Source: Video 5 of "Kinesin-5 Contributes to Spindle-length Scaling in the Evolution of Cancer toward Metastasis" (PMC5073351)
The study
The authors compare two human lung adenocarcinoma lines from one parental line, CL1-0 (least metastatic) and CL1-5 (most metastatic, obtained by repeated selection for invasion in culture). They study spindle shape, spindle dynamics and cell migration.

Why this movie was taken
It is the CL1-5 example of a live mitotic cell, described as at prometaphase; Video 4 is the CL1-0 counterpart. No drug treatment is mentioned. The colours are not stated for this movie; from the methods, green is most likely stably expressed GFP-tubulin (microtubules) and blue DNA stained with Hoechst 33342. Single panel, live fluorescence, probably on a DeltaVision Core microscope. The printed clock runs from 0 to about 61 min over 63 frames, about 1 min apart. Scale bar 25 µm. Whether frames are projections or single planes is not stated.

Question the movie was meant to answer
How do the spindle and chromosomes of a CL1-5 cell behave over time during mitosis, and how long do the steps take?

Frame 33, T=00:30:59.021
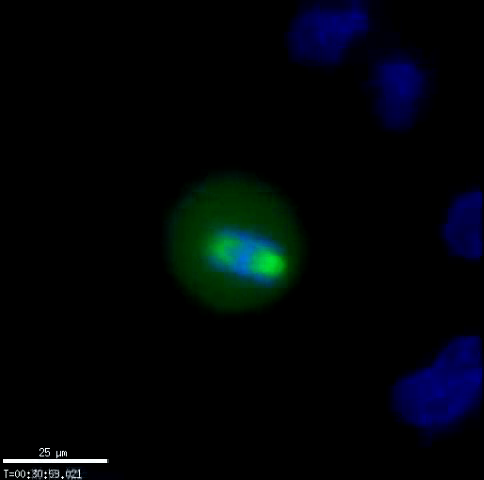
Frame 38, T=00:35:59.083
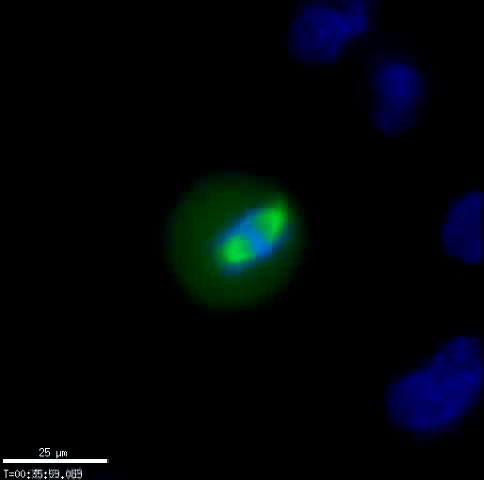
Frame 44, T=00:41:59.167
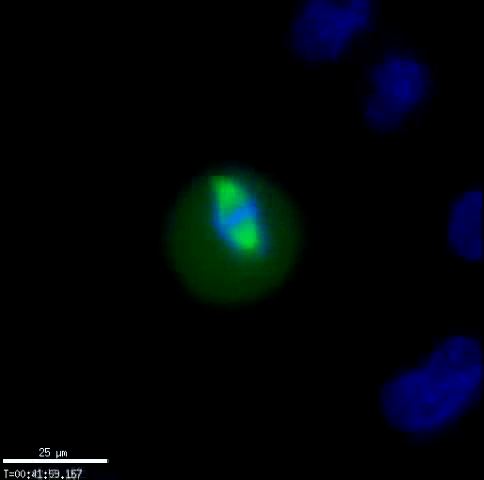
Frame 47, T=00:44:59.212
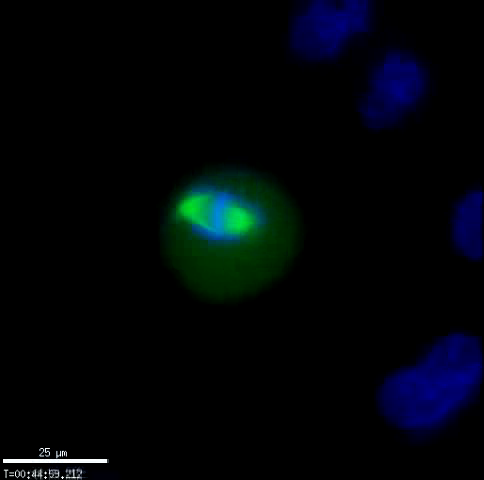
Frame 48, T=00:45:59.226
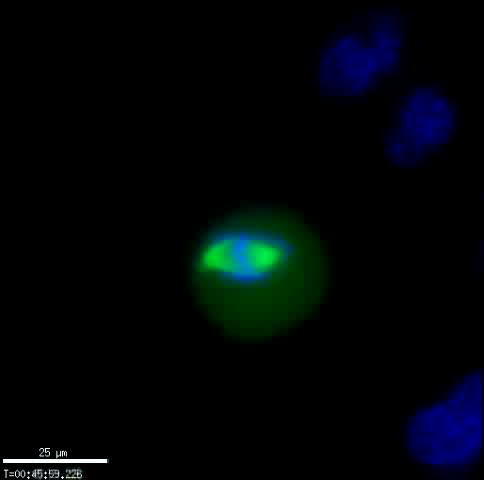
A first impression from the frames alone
The spindle orbits the cell, with the same pole leading, rather than only pivoting. Seen: the spindle axis turns just over a full circle, almost all in one direction. The spindle midpoint also travels around the cell centre, passing each side of the cell in turn. For much of the path the axis lies roughly tangential to the nearby cortex, with the same pole in front. Known: metaphase spindles often rock or rotate until a cue captures them, and some rounded mitotic cells have revolving cortical or subcortical actin waves. Inference: locking of orientation to orbital position suggests a travelling force, such as a moving dynein-rich or actin-rich cortical zone, or the whole cell turning about the vertical axis. Randomly shifting pulls would more easily give back-and-forth motion. The notes describe a swing but do not treat the orbit and orientation as one coupled motion.

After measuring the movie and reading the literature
Spindle circles inside one dividing cancer cell
In one rounded lung-cancer cell, the whole division spindle travelled about once around the inside of the cell in half an hour, with the same end in front and close to the cell edge, while the cell outline did not appear to turn with it; what drives this was not tested.

The tests that would decide the cause (beads or a membrane marker, cortical labels, perturbations, more cells) cannot be run on these files. What follows is the motion of one cell.

A mitotic spindle usually sits near the middle of a rounded cell and rocks until anchored. In this CL1-5 cell it does something more directed. After nuclear breakdown it is central with a steady axis; around frames 30-33 it slips to one side, and then it begins to turn. Measured from the cell centroid, which removes three stage recentrings, the axis turns 411° and the midpoint 378° in 30 minutes, nearly always counter-clockwise, with three small reversals. One 69° step of the midpoint falls at a recentring; up to then its orbit is 304°.

The same pole stays in front: by continuity, and because stray chromosomes trail behind the rear pole in 30 of 31 frames. The front pole is also nearer the cell edge in 31 of 31 frames, 3.0 against 8.7 µm. The spindle is not mainly tangential, as first described, but oblique, about 50° from the radius, and the two angles are only loosely coupled (r = 0.25 per minute).

Is the whole cell spinning? Probably not, but it is not excluded. Outline irregularities away from the spindle mostly stay put: correlation about 0.44 unrotated against about zero when rotated with the spindle, unrotated better in 72-83% of overlapping frame pairs. Against this, the test fails around the last recentring, one interval gives no difference at one threshold, and the cytoplasmic green ring follows the spindle, probably from glow. Dents imposed by neighbours could also stay fixed.

In the one CL1-0 cell, the spindle is off-centre and drifts about 100° around the cell but hardly changes orientation. So being off-centre, or imaged every minute, was not enough to cause turning in that cell. With 1 cell against 1, no difference between lines can be claimed.

I infer, without a test, that the front pole is pulled along the cortex from one side. A travelling actin or dynein zone would look the same. Persistent direction does not by itself demand such a zone.

The paper does not mention rotation in the text I read; Figs 1, 2 and S4, which I viewed, do not show it. Figs 3 and 4 were not viewed. The nearest paper opened reports excessive spindle motion in delayed HeLa cells after BAG3 or HSPB8 loss, with about 20% of controls rocking. A one-way, nose-first turn of about 400° was not found in ten searches of open papers, which is not exhaustive. I place it as a well-measured single case of a known kind.

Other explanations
1. Travelling cortical or subcortical zone (actin cloud or dynein patch), the first reader's preference: fits the one-way path. No zone is visible because none is labelled; the loose coupling does not require one. About 25%, not separable from self-sustaining pull.
2. Whole-cell turning about the vertical axis. For: one-way turning at fairly constant radius; green ring co-rotates. Against: mostly static outline, axis-orbit angle drifting by tens of degrees. Dents imposed by unseen neighbours could stay fixed while a cell turned. About 20%, not excluded.
3. Cytoplasmic or actin flow carrying the spindle: explains the orbit, less easily the constant leading pole near the cortex. About 10%; untested.
4. Light stress or delayed mitosis as upstream contributor: Hoechst excited each minute, no anaphase by 61 min. Video 4 was imaged the same way for longer without spinning, but it is one cell of another line. Possible, about 40% as contributor; compatible with 1-3.
5. Drift, splicing or registration artefact: rejected for the axis turn, which proceeds between recentrings; one 69° orbit step (61-62) coincides with a recentring.

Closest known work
Nearest opened: PMC4619738 (passages). BAG3 or HSPB8 depletion in HeLa gives unusually motile spindles, with large xy movements and z rotations in about 53% of BAG3-depleted cells, and mitotic delay; about 20% of control-siRNA cells rock. Same: excessive spindle motion in rounded, delayed human cancer cells. Left as new: a one-way turn of about 400° with the same pole leading and near the cortex, measured in 1 unperturbed-by-drug cell; the passages I read do not describe this, but I did not watch that paper's movies.
PMC6597755 (opened, passages): MARK2 recentres spindles off-centred by actin disassembly; passages concern recentring, not circling.
PMC6599018 (opened in part; abstract): spindle-positioning screen scored as metaphase angle; its later sections were not read.
PMC6240335 (abstract; keyword search gave no match): Plk1 inactivation enriches cortical dynein/NuMA/LGN and affects orientation.
PMC7795263 (abstract only): subcortical actin cloud in mitosis; a lead for rival 1.
Memory only, not tested: revolving actin clouds and cortex-driven spindle rotation in HeLa.

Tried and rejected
- Cytoplasmic green ring as rotation tracer: follows the spindle; set aside as probable spindle glow, though it goes against my reading.
- Faint blue rim marks, frames 25-42: look like compression blocks at high gain.
- Outline Fourier modes: small amplitude, wandering phases.
- Unmasked outline correlation: contaminated by a bulge near the leading pole, possibly glare; its best match even wandered to large negative rotations.
- Strict tangential alignment: rejected, median 50° from the radius.
- Tight step coupling: not found, r = 0.25 at 1 min.
- Outline test across the last recentring: fails.

